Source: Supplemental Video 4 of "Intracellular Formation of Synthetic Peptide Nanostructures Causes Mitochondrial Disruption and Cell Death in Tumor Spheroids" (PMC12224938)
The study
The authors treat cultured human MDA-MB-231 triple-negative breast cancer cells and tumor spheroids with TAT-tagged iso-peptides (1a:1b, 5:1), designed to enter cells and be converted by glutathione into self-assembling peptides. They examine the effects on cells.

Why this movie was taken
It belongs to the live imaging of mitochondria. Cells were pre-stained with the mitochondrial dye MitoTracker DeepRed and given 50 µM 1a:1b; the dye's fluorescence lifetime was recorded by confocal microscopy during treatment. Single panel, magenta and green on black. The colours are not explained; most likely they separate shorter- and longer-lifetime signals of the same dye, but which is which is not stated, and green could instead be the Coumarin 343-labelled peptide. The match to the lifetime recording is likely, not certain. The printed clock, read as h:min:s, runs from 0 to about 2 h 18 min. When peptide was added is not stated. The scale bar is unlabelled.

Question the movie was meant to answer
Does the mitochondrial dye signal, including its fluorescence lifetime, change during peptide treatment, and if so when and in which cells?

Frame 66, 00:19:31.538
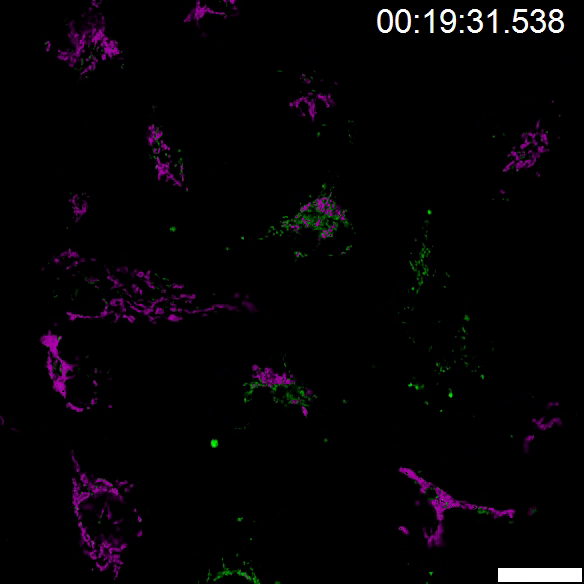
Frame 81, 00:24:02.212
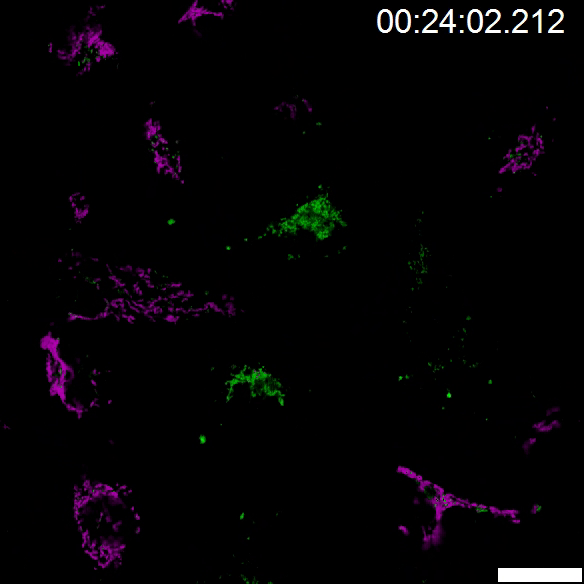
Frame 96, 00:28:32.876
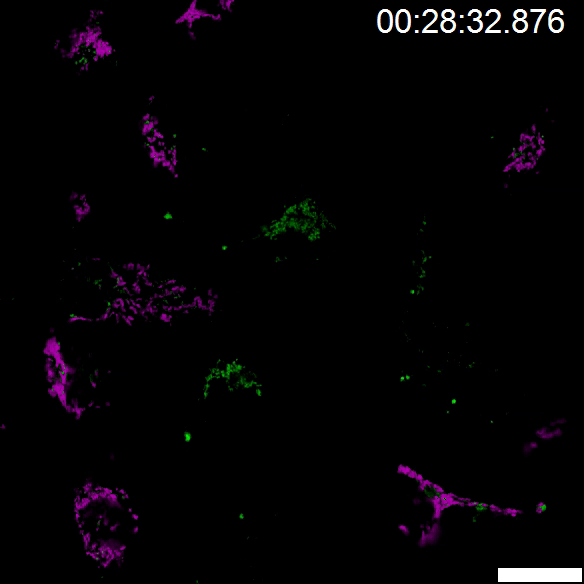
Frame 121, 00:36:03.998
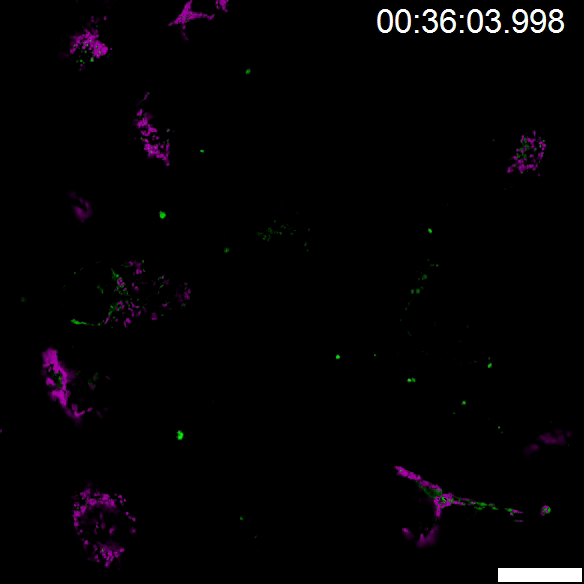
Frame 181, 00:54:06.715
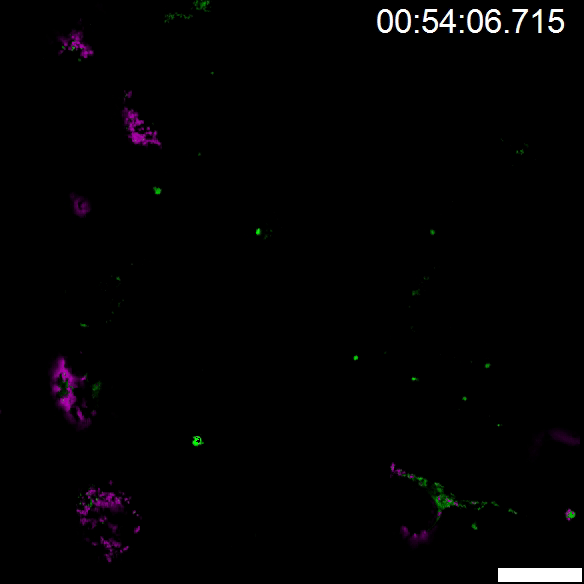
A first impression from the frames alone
A round dye-bearing body with two signal classes moves steadily away from the cell as the arm converts. In the frames a compact round body sits at the arm's end from about 23-28 min. In several frames (about 39-54 min) it shows original-class signal inside or beside a second-class rim. It moves outward in one direction to the field edge by about 1 h, roughly 0.4 scale-bar lengths by eye, while the mitochondria behind it convert and the arm thins. Other compact puncta stay near their places or wander. Inference: a motile mitochondrion in an unseen thin process, a bleb, or a shed vesicle or migrasome carrying mitochondria, which some migrating cells are known to release. A peptide particle that picked up dye is also possible. Two classes in one body suggest an outer and an inner dye environment.

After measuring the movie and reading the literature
One mitochondria-dyed body drifts off a cell's tip
In one peptide-treated cancer cell, a single round body 4-6 µm wide that carried mitochondrial dye before any peptide was visible moved about 27 µm outward from the arm's end, possibly along the cell's thin tip; whether it was still attached or already released could not be seen.

This rests on one body beside one cell. Whether it was attached, enclosed by membrane or contained mitochondrial protein cannot be tested here, and no untreated movie exists.

What is seen: a round dye-bearing body lies about 7 µm past the last mitochondrion of a branched cell's right arm from the first frame. From about 11 min it moves outward. Over 50 distinct images it travels at 0.63 µm/min, with 47 of 49 steps outward, about 27 µm in all, until the field edge cuts it. The arm tip stays put and most tracked objects hardly shift, so drift does not explain it; three of 48 tracked objects were faster.

The body holds both dye lifetimes that the paper defines, 0.65 and 1.20 ns. The longer class lay outward in 63 of 63 measurable frames, as a lobe beside a crescent. This is not special: among 22 objects that could be followed, the body ranks fifth in constancy. Nor was the body simply spared. It was greener than the arm early (24 of 24 images, frames 31-90) and less green late (16 of 16, after frame 150). It brightened five-fold while the arm faded, which refocusing could partly cause.

Video 3 overlaps the field and shows the peptide. The body had dye before any peptide was visible and carried little peptide up to 27 min, which makes a dyed peptide particle very unlikely. The arm does not thin: its mitochondrial signal fades while the peptide outlines a bulging process that narrows to a strand. From about frame 180 the strand points at the body's height within about 1 px; before that the body is 2-4 µm to one side. Attachment is inferred.

The best reading, at about 55%, is a mitochondria-bearing swelling carried along the cell's drawn-out tip. Video 2 shows mitochondria stranded in broken processes, also visible in Fig S26, but 0 of 3 tracked remnants moved, which counts against passive stranding as the full answer. A released vesicle is the main rival: blebbisomes of this line move and carry mitochondria but are larger. Mitochondria in nanotubes move at a similar mean speed, 17.5 nm/s against 10.5 here.

The source paper reports the lifetime shift and shows the body as an unmarked dot in Fig 6; the passages read do not discuss it. Moving mitochondria-bearing bodies are known. What remains is one example followed by lifetime, of modest interest.

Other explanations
1. Released large vesicle (blebbisome or large oncosome), about 25%. For: size, gap from the arm, own movement, class history different from the arm. Against: no membrane marker, no severing event seen, possibly already separate at frame 1, strand points at it late. A migrasome proper (0.5-3 µm) is too small.
2. Part of a neighbouring cell, or two adjacent bodies, drawn toward the unseen area at the right, about 15%. For: two lobes, steady direction. Against: Video 3 shows one disc; no neighbour visible.
3. Peptide particle that took up dye, about 2%. Against: dye before visible peptide and low peptide to 27 min; not measured after that.
4. Stage drift or optical colour offset, about 2%. Against: checks. Movement in one 45 s step is under 0.5 µm, less than the 1.8 µm class offset.
5. Phasor class splitting of an intermediate-lifetime object: affects the meaning of the colours, not the motion. For: continuous phasor cloud in Fig S27 and similar polarity in other objects. Not excluded.

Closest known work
Nearest opened: PMC11906356, blebbisomes from this cell line, motile, with mitochondria, tethered by a nanotube before release. Same: line, separated round body with mitochondria, motion. Differs: mean 10.9 µm, blebbing shown; here 4-6 µm, no membrane seen.
PMC5833423 (opened): mitochondria move in membrane nanotubes at 17.5 nm/s mean; here 10.5 nm/s. Heart cells, motion saltatory; here steady.
PMC13068050 (opened): mitochondria-targeted drug drives mitochondria to retraction-fibre tips in 4T1 cells. Differs: migrasome marker, smaller bodies.
PMC10189453 (opened): drug-treated breast tumour cells pass mitochondria through nanotubes; other line and drug.
PMC12700901 (opened): dye lifetime reports membrane potential; no moving bodies.
Left as new: only that one such body was followed by dye lifetime, with its class mix differing from its cell's over time.

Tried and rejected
My own earlier claim that the stable polarity was unusual: withdrawn, body ranks 5th of 22. My earlier claim that the body was spared or delayed: withdrawn, it changed partly before the arm. 'No detectable peptide' narrowed to low peptide up to 27 min. Rejected from the first reading: arrival at 23-28 min, core-and-rim shape, thinning arm. Rejected causes: stage drift, field-wide colour offset. Hand-placed tracking of static dots failed and was replaced. Video 2 remnants as moving counterparts: 0 of 3 move.

